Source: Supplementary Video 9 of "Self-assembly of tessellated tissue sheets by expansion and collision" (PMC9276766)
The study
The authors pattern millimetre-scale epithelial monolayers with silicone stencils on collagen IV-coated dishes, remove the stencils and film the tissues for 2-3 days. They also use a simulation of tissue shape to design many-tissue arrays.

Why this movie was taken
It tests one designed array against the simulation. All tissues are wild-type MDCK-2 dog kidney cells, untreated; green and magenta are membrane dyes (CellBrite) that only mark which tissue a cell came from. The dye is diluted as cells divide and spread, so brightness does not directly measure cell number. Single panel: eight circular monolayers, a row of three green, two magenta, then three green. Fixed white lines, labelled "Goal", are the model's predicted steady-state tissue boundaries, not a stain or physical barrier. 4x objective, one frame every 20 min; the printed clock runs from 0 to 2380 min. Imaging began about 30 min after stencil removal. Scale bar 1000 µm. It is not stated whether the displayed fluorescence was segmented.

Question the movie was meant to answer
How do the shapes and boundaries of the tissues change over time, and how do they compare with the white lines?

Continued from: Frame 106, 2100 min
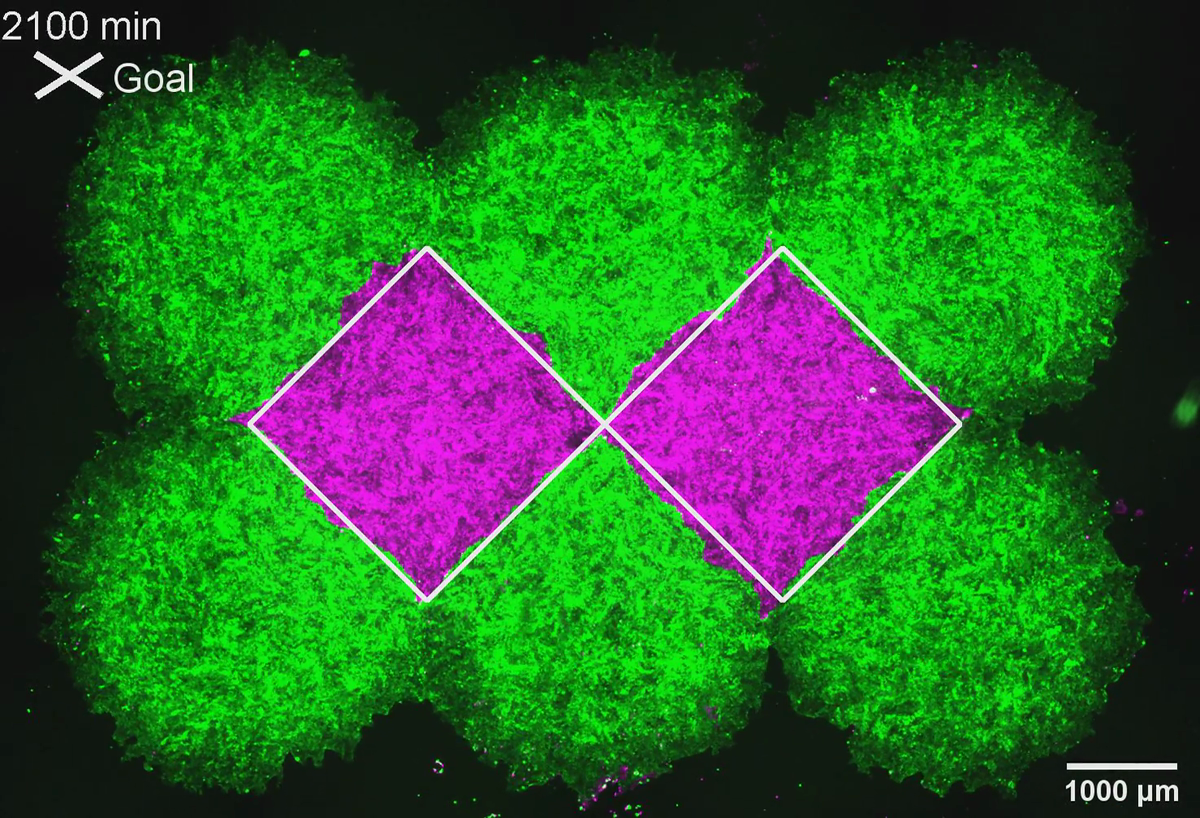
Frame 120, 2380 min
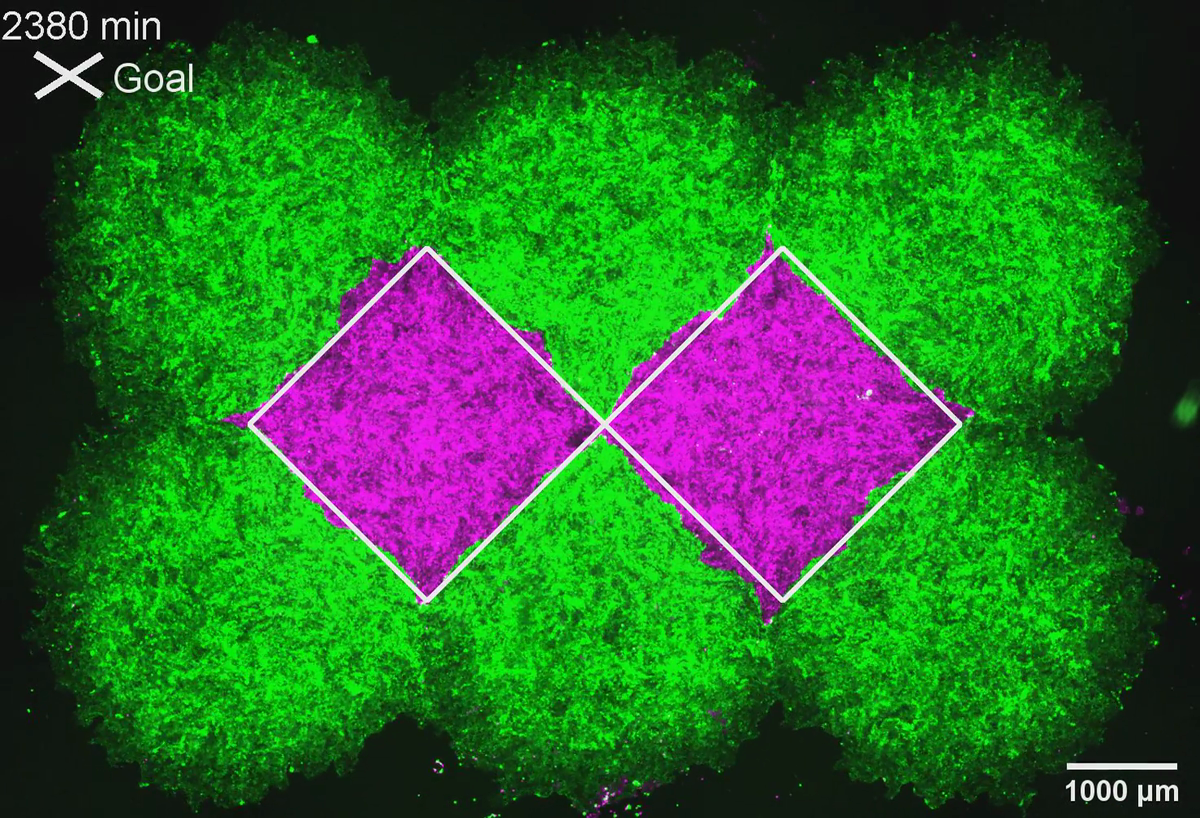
The middle tissues have settled into a near-steady state in both shape and motion. Their flank seams have shifted by only about 0–15 µm in almost five hours, and dye drift inside them has dropped to about 3 µm/h, down from about 22 µm/h when they were spreading freely. Cells within 350 µm of the outer sheets' free rims still move at about 18 µm/h, those rims still advance at roughly 20–30 µm/h, and the sheets zip their mutual seams outward: the notch between the lower row's centre and right sheets has closed by 0.4–0.5 mm. Motility therefore persists where matrix is free, and the middle sheets are quiet because they are enclosed.

The pointed tips still creep, by about 35–65 µm at the left diamond's outer corner and the right diamond's top and bottom, probably carried or squeezed by outer cells moving past them.

Slow seams on their own could reflect balanced forces, but the loss of internal movement on both sides of each seam suggests that dense cells have largely jammed. In freely expanding MDCK sheets, cell number is known to outgrow area over two days (PMC7498264), and area has only about doubled here, so crowding is likely; density was not measured. The outward seam bias has almost ended, leaving any pressure difference too small to move the boundary much.

The final shapes match the predicted diamonds except for lobes, tips and inward offsets of about 0.1–0.25 mm. Starting geometry plus contact-limited spreading is thus enough to account for them, without any difference in cell type.

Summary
Each MDCK-2 sheet spreads on collagen IV through crawling, fingered edges, while junctions couple follower cells and division probably adds more. Contact locally stops that advance, so starting geometry becomes final shape. From 0 to 300 min all eight sheets expanded almost independently, at roughly 30–35 µm/h for the middle ones. Contacts began soon after 300 min, and by 600 min the middle sheets had met neighbours on seven of eight flanks. By 900–1200 min these flanks had become nearly straight seams, while cells at the corners kept entering bare matrix and several whole sheets slowly rotated. The left middle sheet reached its outer corner near 1500 min; the right sheet's lagging corner was nearly filled by 1800 min. Both discs, initially about 1.75 mm wide, had then become diamonds about 3.2 mm across, with about 2.2 times the area.

Enclosure then quieted the cells themselves. Dye drift inside the middle sheets fell from about 22 µm/h at 280 min to 13.5 at 1480, 7 at 1780 and 3 at 2340 min, while cells near the outer free rims kept about 18 µm/h. The seams crept outward by a few µm/h until about 2100 min and then almost stopped. The outer rims still advanced at 20–30 µm/h and zipped together, so the middle sheets' arrest reflects enclosure. Contact inhibition, crowding and balanced forces are likely causes, but none was measured.

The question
The middle tissues change from discs to rounded squares to diamonds, and their boundaries form close to the white lines and then largely hold. The movie answers this clearly for shape: 0 min gives the starting discs, 600 and 1200 min show seams forming, and 1800 and 2380 min show the match. Lobes, tips and inward offsets depart from the lines by about 0.1–0.25 mm. The diamonds come close to a steady state, with seams and interior nearly still, but the tips creep and the array still grows. The lines hide exact contact at the shared vertex, although middle tissue from both sides fills the space just below it by 1800 min. One array also cannot establish reproducibility or mechanism.

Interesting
First, seams remember where the sheets were placed. Across the eight flanks, the midpoint of the starting gap relative to the line predicts the seam's offset at 900–1200 min (correlation about 0.8) and less well at 2380 min (about 0.65), after outward creep on several flanks (moderate confidence with eight flanks). The left sheet's upper-left lobe is the clearest exception. Rerunning the simulation from the measured outlines would test this.

Second, middle cells form narrow tips where outer sheets converge. The left tip lengthened from about 0.02 to 0.2 mm after the outer sheets had met ahead of it, so following bare matrix cannot be the whole cause; dragging or squeezing by outward-moving neighbours may contribute (low to moderate confidence). It resembles the short tip in another movie of this study, "minimal escape", where converging sheets collide ahead of a third. Nuclear tracking, traction maps and ablating one neighbour beside a tip could separate these.

Third, quiescence spreads from the enclosed region. In the outer sheets, dye stays brighter toward the diamonds, notably in the upper centre sheet, and cells beside the seams slow to about 5 µm/h while rim cells do not. Blocked cells may be crowded and divide less (moderate confidence for slowing, low for division, since dye is not density). Nuclear counts and EdU along this axis, and inside the diamonds, would test it.

